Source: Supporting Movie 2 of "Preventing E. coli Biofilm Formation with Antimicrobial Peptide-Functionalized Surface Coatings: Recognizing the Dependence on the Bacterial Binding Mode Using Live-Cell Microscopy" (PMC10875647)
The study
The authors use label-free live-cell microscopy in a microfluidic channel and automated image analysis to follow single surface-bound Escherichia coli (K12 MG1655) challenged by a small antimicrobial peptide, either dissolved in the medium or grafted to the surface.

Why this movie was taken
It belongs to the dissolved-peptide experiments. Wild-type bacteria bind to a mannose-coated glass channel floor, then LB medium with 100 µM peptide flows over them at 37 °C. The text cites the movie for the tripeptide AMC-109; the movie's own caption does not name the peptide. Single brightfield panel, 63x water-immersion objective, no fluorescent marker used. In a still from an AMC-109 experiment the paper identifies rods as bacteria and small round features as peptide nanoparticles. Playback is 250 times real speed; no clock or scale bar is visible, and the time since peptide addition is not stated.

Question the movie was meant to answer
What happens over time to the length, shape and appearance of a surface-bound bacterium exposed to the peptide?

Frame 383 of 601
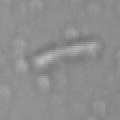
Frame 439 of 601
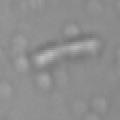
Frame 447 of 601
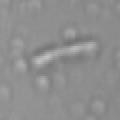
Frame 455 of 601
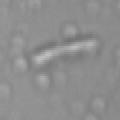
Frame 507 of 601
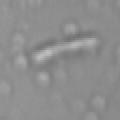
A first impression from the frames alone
Two bright compartments and a dimmer hinge appear near midcell during shrinkage. Seen: before shrinkage the rod is a continuous shallow arc (frame 343). From frame 361 to 378 it reads as two brighter, straighter segments meeting at an angle across a dimmer stretch near or slightly off midcell, and this pattern persists through refocusing. No outline pinch is resolved. Inference: cytoplasm may have withdrawn from midcell (plasmolysis), the two sister nucleoid regions may have condensed, or an unresolved division site may already separate two compartments. The notes treat the dim stretch only as not clearly a septum.

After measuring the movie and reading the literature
Dying bacterium turns patchy around unchanged middle
In the single peptide-exposed bacterium filmed, the two halves became brighter and banded as the cell suddenly shortened, while the middle kept about the same brightness; the bend and a faint dip at the middle were already there.

This is one cell, one shrinkage event, in one movie. No other movie of the paper shows a dying cell (0 of 5), so repetition cannot be tested, and the movie has no marker that could test a cause.

Most of the wording 'compartments and hinge appear' fails. The bend formed while the rod was still growing: 10.9 degrees before shrinkage, 10.9-12.4 after. What happened at frames 343-347 was a 5-7 degree swing of the whole rod. A shallow relative dip near midcell was also developing beforehand (mid/halves 0.82, then 0.64), and extending that trend would predict 0.50, lower than the 0.57 seen afterwards. The dip ratio by itself is therefore no proof of a step at shrinkage. No pinch is resolved, and each half has two peaks, so 'banded' is better than 'two compartments'.

What does hold is that the halves brightened as the cell shortened by about 13%. Matching frames for focus with three separate surface particles, the left half gains 10-11 units and the right 9-10, while the middle changes by -1.0 to +0.4; in none of the frame pairs did the middle gain as much as either half. These frames are repeats of one cell, not replicates. The brightening goes with both phases of shortening, mostly the second, around frames 367-389. The pattern moves with the specimen, not with video blocks. A local lift of the rod is not excluded. Around frame 535 a bright spot settles in the gap; whether it is a peptide particle or part of the cell cannot be told.

In the other movies the same ratio is near 1 in four cells and 0.83 in the shortest, so a mild dip also occurs without dissolved peptide.

The likeliest reading, about even odds, is cytoplasmic condensation after membrane damage. The nearest paper opened shows dense and light regions in antibiotic-treated E. coli, identified there as plasmolysis; LL-37 makes E. coli shrink at permeabilization. Carrying this over is inference, and LL-37 increases DNA-ribosome mixing rather than separation. A pre-division midcell region may contribute.

The source paper already says that shrinking, dying cells become irregular with uneven intensity, and Figure 3h shows banded, spotted and kinked rods. Figures 2 and 4 and Figure S5 add nothing on this. What remains is a single-cell detail: the middle stays level while the halves brighten.

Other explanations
1. Pre-division midcell region (segregated nucleoids or early division site), already faint in the growing cell and made plainer by condensation: about 25%. For: near midcell in the longest stage, dip grows with length before shrinkage. Against: dip spans about 0.35-0.56 of length, too wide for a septum; no pinch; nucleoids have lower refractive index than cytoplasm (abstract only), so bright sister nucleoids are not the simple reading. Marker test cannot be run.
2. Optical change of the rod itself (tilt or local lift as it turns at 343-347): about 20%. For: rotation coincides; ratio correlates with focus. Against: three separate particles used as focus match give the same result. The particles sit on the surface, so lift of the rod alone is not tested.
3. Peptide particles on the cell making the bands: about 5%. For: particles all around; the frame-535 spot arrives suddenly. Against: bands brighten gradually and together with shortening.
4. Video-block artefact: below 2%; raw images not available.

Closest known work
Nearest: PMC8055701 (opened): kanamycin- or ciprofloxacin-treated E. coli, cytoplasm fragments into dense regions separated by phase-light ones, with inner membrane retraction. Same kind of look; differs in drug, optics and markers. Left as new: only that one cell in a dissolved-peptide experiment (AMC-109 by the text's citation) shows a level midcell gap between brightening halves. PMC5509375 (opened): LL-37, shrinkage at permeabilization, septating cells earlier; no midcell gap in passages read. PMC6298785 (opened): LL-37, slight shrinkage with uptake. PMC6338858 (opened): LL-37 rigidifies cytoplasm, nucleoid expands somewhat. PMC11774018 (opened): death depends on length. PMC10328936 (opened): AMC-109 on S. aureus model membranes, no pores. PMC11205073: abstract only.

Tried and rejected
Block artefact: edges follow particles. Focus as sole cause: matched by three particles. New hinge: angle precedes shrinkage. Darkening middle: change between -1.0 and +0.4 at matched focus. Two uniform compartments: two peaks per half. Step in the dip ratio: not established, since the extended earlier trend predicts a still lower ratio. First segmentation failed at frame 355 and after 535; those values were discarded. Controls for the measurement: it detects the frame-535 spot and the dip within the right half.

